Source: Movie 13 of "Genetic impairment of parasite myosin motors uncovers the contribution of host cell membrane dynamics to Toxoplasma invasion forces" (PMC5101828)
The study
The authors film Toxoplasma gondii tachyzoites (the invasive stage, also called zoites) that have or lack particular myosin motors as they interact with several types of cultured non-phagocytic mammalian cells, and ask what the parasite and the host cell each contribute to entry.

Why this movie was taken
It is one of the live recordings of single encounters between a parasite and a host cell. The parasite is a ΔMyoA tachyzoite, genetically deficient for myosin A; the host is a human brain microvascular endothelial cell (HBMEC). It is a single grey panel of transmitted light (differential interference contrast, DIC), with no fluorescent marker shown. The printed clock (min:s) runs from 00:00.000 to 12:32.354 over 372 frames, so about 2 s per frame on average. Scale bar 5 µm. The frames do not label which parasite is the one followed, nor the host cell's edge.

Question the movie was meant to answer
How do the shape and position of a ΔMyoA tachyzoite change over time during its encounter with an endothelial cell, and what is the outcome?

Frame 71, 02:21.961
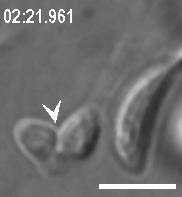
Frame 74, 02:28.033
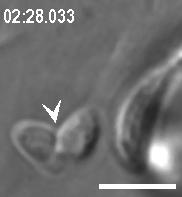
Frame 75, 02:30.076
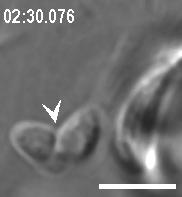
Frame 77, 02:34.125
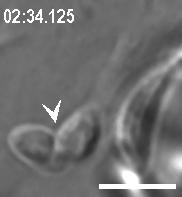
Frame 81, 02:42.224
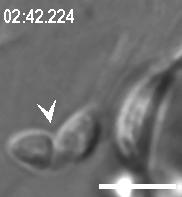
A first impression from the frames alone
Host-like envelope forms, lasts about 6 min, then is lost before the zoite is stretched and backs out. Seen: a fold beside the waist broadens into a smooth rim around this half by about 01:47-02:21. The half has low relief inside the rim until about 07:52. By 08:35 the broad rim is gone and relief is strong again. It stays largely so while the neck lengthens (08:35-08:55), collapses, and body moves into this half (from about 09:44). Inference: a macropinocytosis-like cup may have wrapped the stalled zoite without sealing and then retracted, so that unwrapping removed the restraint or push that held the zoite in. Reversible wrapping would make host membrane dynamics a decider of success or rejection. Caveat: a focus step at about 08:14 coincides with the abrupt shrinkage of both rims.

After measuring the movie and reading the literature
Envelope forms around parasite; its loss is unproven
In this one movie a rim appears around half of a stalled Toxoplasma parasite without an overall focus change, but it vanishes within a single two-second frame step that also looks like a focus jump, so the movie cannot show that the host cell unwrapped the parasite before it backed out.

Two tests the proposal needs cannot be run: there is no host-membrane label and no z-stack. Everything below concerns one event.

A Toxoplasma tachyzoite lacking myosin A depends on host membrane folds to enter. Here it is pinched almost in two and later backs out of an endothelial cell. The first reader proposed that an envelope wrapped the half still outside, lasted six minutes, then withdrew and freed the parasite.

Formation is seen. Between frames 46 and 64 a fold beside the waist becomes continuous with a contour around the lower-left half. The neighbouring zoite kept its appearance (correlation 0.98-0.99) while the lobe's core relief fell from 114 to 52, and lobe-free background patches show no step. A brief brightening at frames 47-48 coincides with the start but is over by frame 49. The contour's material is inferred. Labelled movies show host membrane cups of this scale, but a bystander zoite in Movie 17 has a bright two-sided contour with almost no membrane signal, and rim size changes at all three abrupt image changes after it forms.

Loss is not established. The rim goes between frames 244 and 245, two seconds: extent falls from 28 to 23 px. Both lobes change together and background correlation drops to 0.34 against 0.66-0.81 nearby. I read this as a focus step. Against that reading, a second background patch is only mildly affected, 14 to 46 of 362 time points are as low depending on patch, and a bright bead shows no clear step. Still, two lobes and background changing within one frame is not what a retracting cup would give.

The proposed order is also weakened. Lobe separation had already grown from 47.9 to 53.0 px while the rim was visible; it then rose faster, 56.6 to 64.6 px by frame 261. The acceleration would suit unwrapping; the earlier start does not. Relief did not jump at rim loss.

None of five other movies shows a cup on the extracellular half that demonstrably retracts before release. The paper uses this movie for the constriction (Fig. 6c) and describes retracting membrane tunnels in other events (Fig. 7). It does not discuss this rim in the passages read. Dictyostelium on hourglass-shaped yeast already shows cups that stall at the neck, retract and release the particle.

Verdict: a real local contour, probably partly host membrane, whose apparent loss is most likely a focus step. Reversible wrapping as a cause of rejection remains untested.

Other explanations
1) Lobe tilt or rise in z plus DIC halo, with only a small fold at the waist: about 25%. For: rim size changes at focus jumps; the lobe rounds and moves as the rim forms; a Movie 17 bystander zoite has a two-sided bright DIC contour with almost no PM signal around it. Against: the contour joins the fold and departs from the lobe outline at frames 60-70.
2) Bleb of the zoite's own membrane, as described for failed entries: about 10%. Against: the bleb in Movie 15 is a rounded lateral bulge; this rim grows from the waist fold and hugs the lobe.
3) Global focus artefact from the start: about 5%. Against: crescent reference and no background step at onset. For: brief brightening at 47-48.
4) Real wrapping then real unwrapping that allowed release: about 12%, nested within the best explanation's first part. For: the rim does not return after 245 and separation accelerates then. Against: its only visible loss is a one-frame change in both lobes and background, and stretching had already begun.

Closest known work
Nearest: PMC3022777 (opened). Dictyostelium and hourglass-shaped budded yeast: the cup stalls at the neck, can extend past it, retract to it, and disassemble to release the particle, with myosin-II on retracting cups. Same: two-lobed object, neck constriction, reversible cup, release. Differs: professional phagocyte, inert particle, labelled actin and membrane markers. Left as new would be the same reversal on a live motor-deficient parasite in a non-phagocytic cell, but that is untested here.
PMC5101828 (source, opened): host PM folds wrap or trap ΔMyoA zoites and PM tunnel retraction precedes release; no loss of a cup on the extracellular half is described.
PMC4184798 (opened): wrapping theory for malaria invasion; only early shallow wrapping called reversible.
PMC3954763 (opened in passages): Toxoplasma acto-MyoA mutants; no matching event there.
PMC7723409 (not opened; abstract): abortive invasion and sealing in malaria.

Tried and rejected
Fine-texture focus index: dominated by the overlaid arrowhead. S-edge rim-brightness measure: did not separate rim from no-rim states visible by eye, so not used as a null. Texture matrix comparing early and late focal planes: patches changed too much. Bead bright area: no clear step at 245, against a simple focus reading. Neck-length threshold: failed, replaced by template tracking of both lobes. Whole-movie background null: step at 245 low in patch A, unremarkable in patch B; patch C unusable early because the lobe crosses it. Rim formation as global focus artefact: rejected.

